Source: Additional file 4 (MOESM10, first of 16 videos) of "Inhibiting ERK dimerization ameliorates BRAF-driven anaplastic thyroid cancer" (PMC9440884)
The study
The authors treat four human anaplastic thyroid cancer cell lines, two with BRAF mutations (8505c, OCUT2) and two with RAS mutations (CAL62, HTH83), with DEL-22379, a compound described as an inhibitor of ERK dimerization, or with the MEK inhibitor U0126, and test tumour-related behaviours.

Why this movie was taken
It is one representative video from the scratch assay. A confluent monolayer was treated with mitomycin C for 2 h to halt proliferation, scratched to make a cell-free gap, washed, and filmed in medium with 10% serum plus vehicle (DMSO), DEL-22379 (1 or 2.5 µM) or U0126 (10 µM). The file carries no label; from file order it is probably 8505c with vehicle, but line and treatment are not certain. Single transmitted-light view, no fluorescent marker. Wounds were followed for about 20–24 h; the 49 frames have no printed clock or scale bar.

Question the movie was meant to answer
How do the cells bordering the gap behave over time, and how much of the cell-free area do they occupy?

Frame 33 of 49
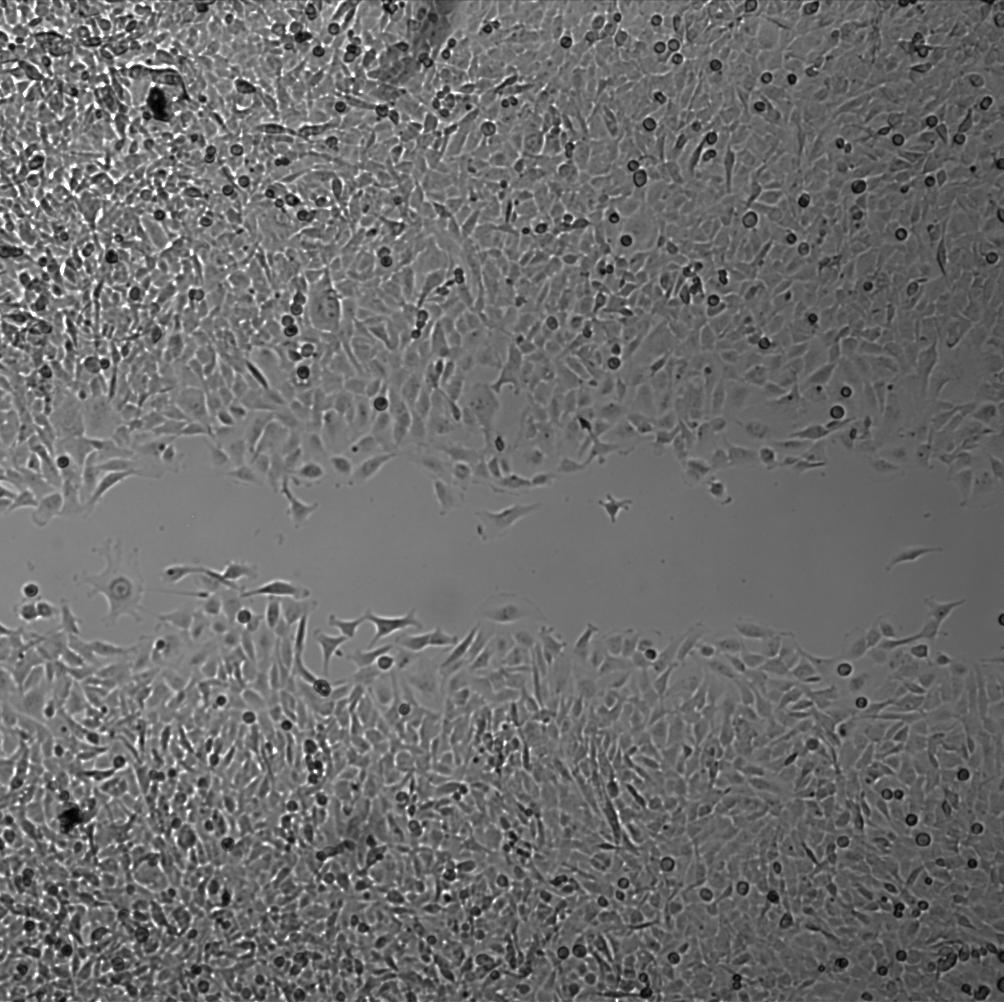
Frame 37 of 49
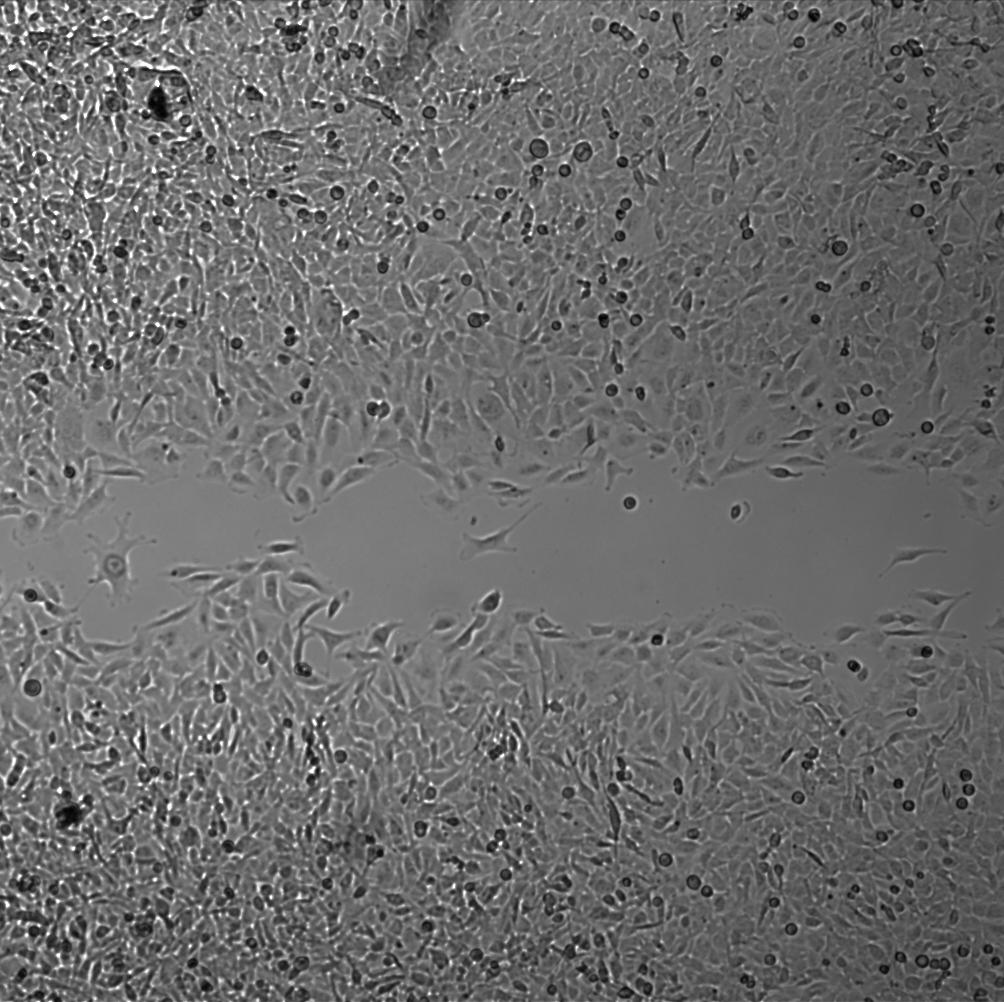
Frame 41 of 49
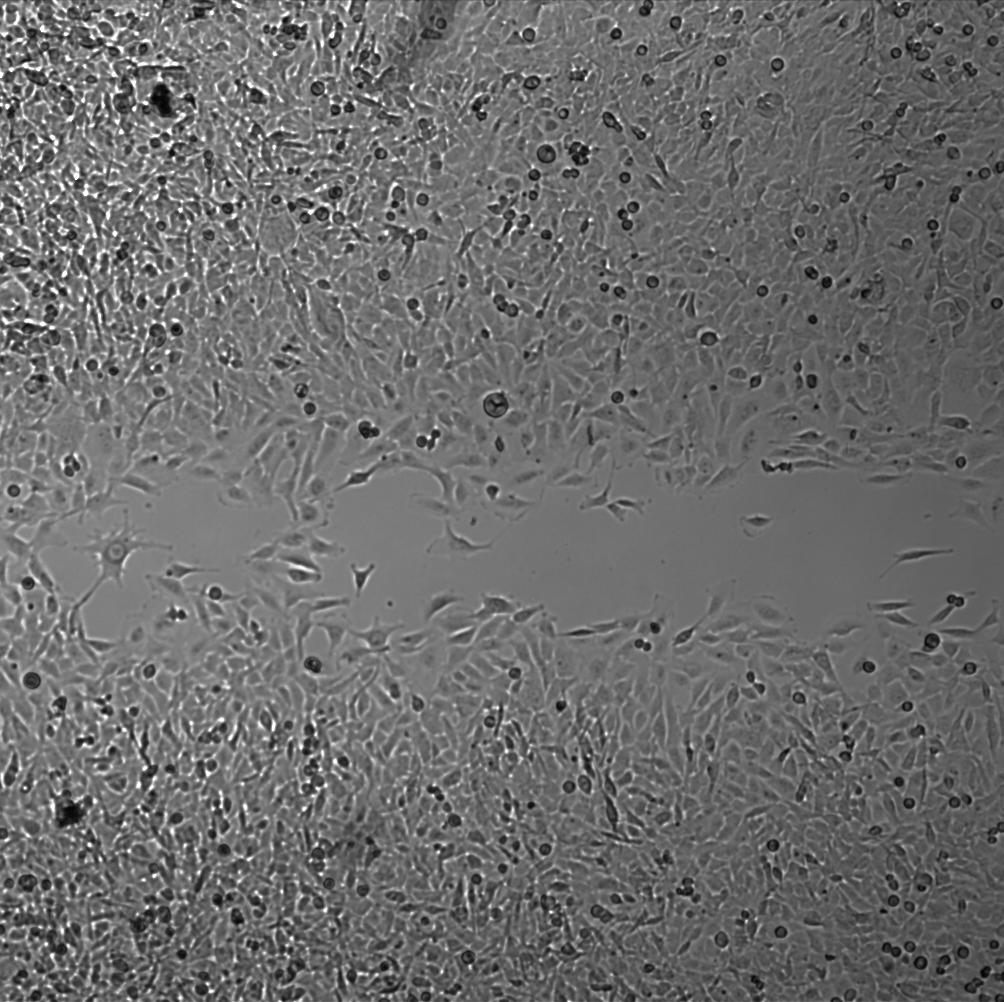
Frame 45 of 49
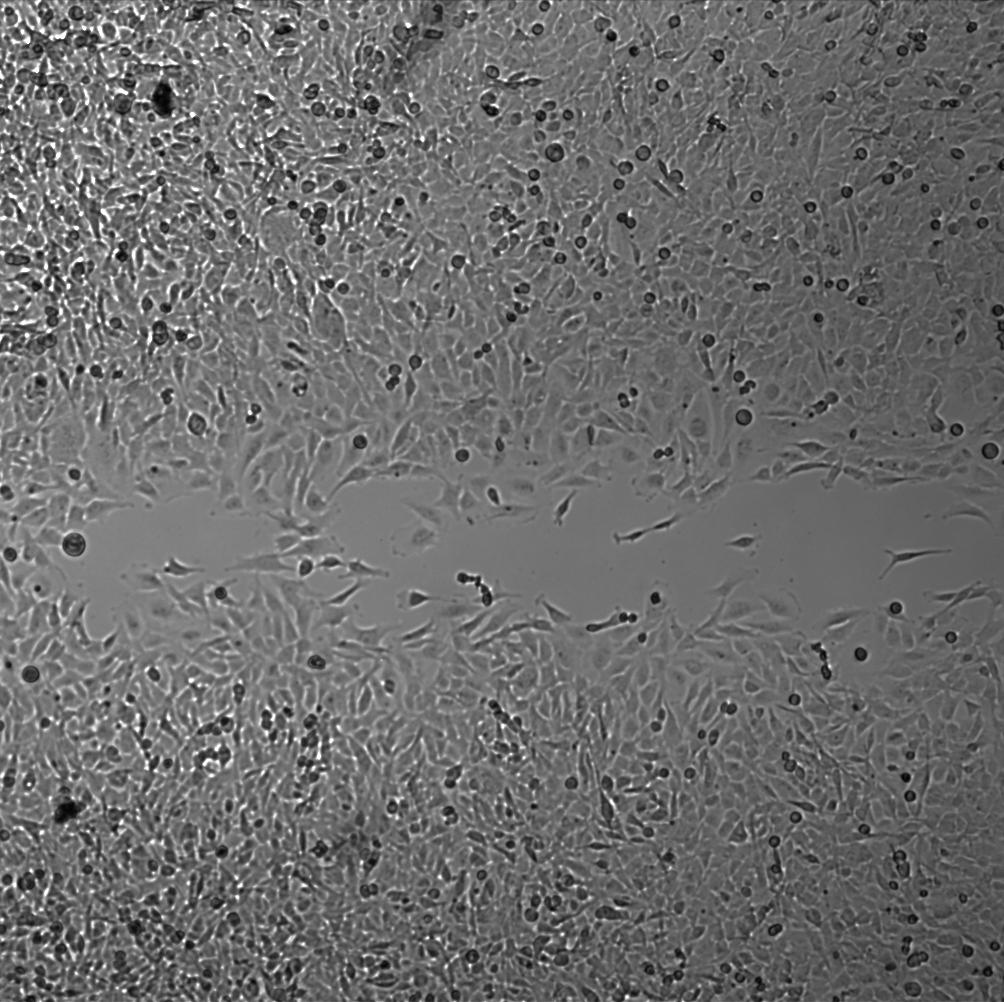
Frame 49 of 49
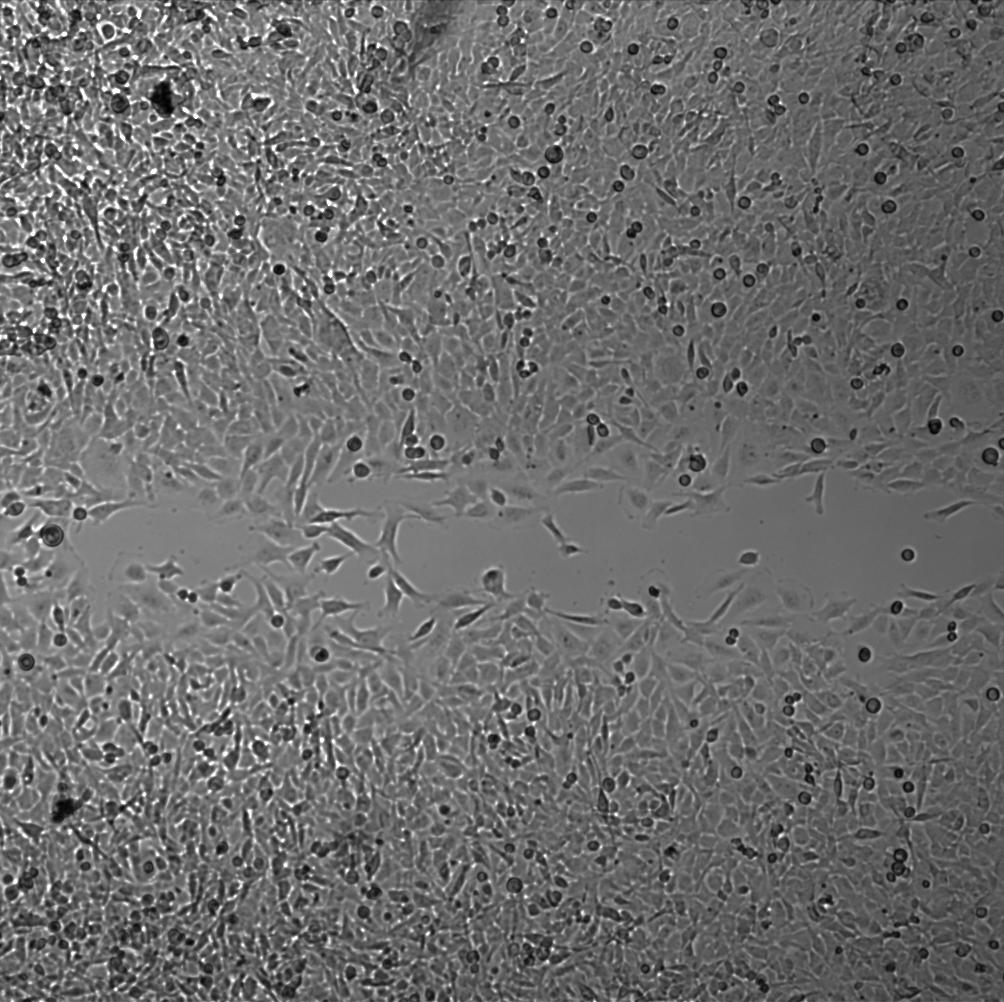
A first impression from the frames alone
A dividing-looking cell forms a chain of bodies that then draws back together. Seen, as recorded in my notes: this leader contracts, rounds, appears spread again, rounds again, becomes a short chain of bodies by frame 45, then largely regathers into a sphere while one piece spreads. Inference: furrow regression after a multipolar or damaged division would create a polyploid cell, which would give a live route to the giant cells in this culture. Reversible blebbing of a stressed or dying cell is a serious alternative, because chromatin is not visible.

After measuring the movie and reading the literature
A cell bursts into beads, then re-forms
In this scratch-wound film a rounded cancer cell at the wound edge turns into a string of beads and then gathers about three quarters of itself back into one ball; a few other cells in the dish do much the same, which looks like cell division that sometimes fails to split the cell, although no chromosomes were filmed.

What cannot be tested comes first: the movie shows no chromosomes, nuclei cannot be counted, there is no death marker, and the target is followed for one frame after it begins to pale. A cause, a multipolar spindle, a polyploid product and a route to giant cells are therefore all untested.

What is seen is clear. A leader on the lower border contracts, rounds, lies spread again, rounds to a smooth sphere at frame 44, is a chain of four or five bodies at 45, two discs plus a small flat piece at 46, and one ball plus the piece at 47-48; at 49 the ball is paler and broader. Drift and splicing do not explain it. The ball holds 0.75-0.81 of the mother's volume, above all 10 bodies from 5 two-way splits in the same film, 0.31-0.60. It is thus not one equal daughter. Separated pairs can come together again (827,138; 776,64), but they look elongated, and the target is nearly round.

The event is not unique in this dish. Of 19 automatic sphere-to-chain hits, against 3.4 by chance, 9 are clear by eye, 8 are overlaps and 2 unclear; with 3 from a looser list there are 12 clear events. Six regather into one main body, four give two bodies, one is ambiguous and one is cut off. One chain ends as two flattening daughters, and one sphere shows a plate-like bar before its chain, which favours mitotic exit with blebbing and failed or unequal cleavage.

Several measurements go against this. Only one of the six is seen fairly clearly as a single flat cell afterwards; two lose volume in the next frame (to 0.49 and 0.54); one is crowded; another event shrinks into dark bodies, like death. The target itself had rounded and respread at frames 37-39, so rounding is not mitosis. Of four other movies only MOESM11 clearly repeats the chain (3 events), none clearly repeats regathering, and MOESM13's excess fails on viewing.

The first reader's observation stands. The interpretation is partly supported: failed cleavage is plausible, the multipolar and giant-cell parts are not shown. One already large cell fragments at frame 48 and is two bodies at 49, so such a cell enters the process but none is seen made by it.

The source paper measures wound area and reports none of this. Blebbing at metaphase exit with coalescence into one binucleated cell is known in HeLa cells (PMC4444126). What remains is a modest new setting, and a caution that cells in mitomycin scratch assays may still try to divide. A DNA label at 3-min intervals would settle it.

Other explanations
1. Reversible non-mitotic blebbing of a stressed cell: 22%. For: no chromatin; earlier round-up and respreading of the same cell. Against: same-looking chain ends in two flattening daughters at 817,648; plate-like bar at 625,38. 
2. Apoptosis, or a dead ball being engulfed by the flat piece at f49: 13%. For: dark beads, many dark bodies, 52,710 and possibly MOESM11 871,219 shrink to specks; the movie ends. Against: the target keeps three quarters of its volume and pales and widens. Figure 2C gives about 80% live cells for 8505c vehicle by reading the plot, without mitomycin, so it neither proves nor excludes death here. 
3. Complete near-equal division with daughters re-apposed or stacked: 9%. For: 827,138 and 776,64 re-approach after separating. Against: near-round outline and volume above all 10 reference bodies. 
4. Collision with debris or the neighbouring pair at f44: 1%. 
5. Splice, drift or focus artefact: excluded by a check.

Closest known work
Nearest, opened by passages: PMC4444126, HeLa cells in alternating electric fields bleb at metaphase exit, and some show furrow regression and rapid coalescence into one binucleated cell; sham cells bleb too, less often. Same: shape sequence. Differs: chromosomes imaged, cause known, cell type. What is left as new: only that shapes of this kind occur in a mitomycin-treated thyroid cancer scratch assay. 
PMC3343085 (opened): chromatin bridges, also after bleomycin, cause furrow regression and binucleation, 4.6-12 h after anaphase in the bleomycin set. Supports mechanism by analogy only. 
PMC9957731 (opened): giant cancer cells by division without cytokinesis, labelled ovarian cancer. 
PMC4891019 (abstract opening only): cytokinesis regression after chrysotile. 
Searches 18, 19, 25, 34, 36 found no thyroid case; limited search.

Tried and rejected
Chance overlap as the whole explanation: rejected (19 vs 3.4), but 8 of 19 hits are overlaps, so no rate is claimed. One equal daughter mistaken for the regathered cell: rejected for the target by volume, not for 708,341. Early clean divisions and late bursts: not supported, a chain occurs at f13. Claimed repeat in MOESM13: withdrawn after viewing. First detector list of 66: too loose. Drug dependence: not testable, movies unlabelled.

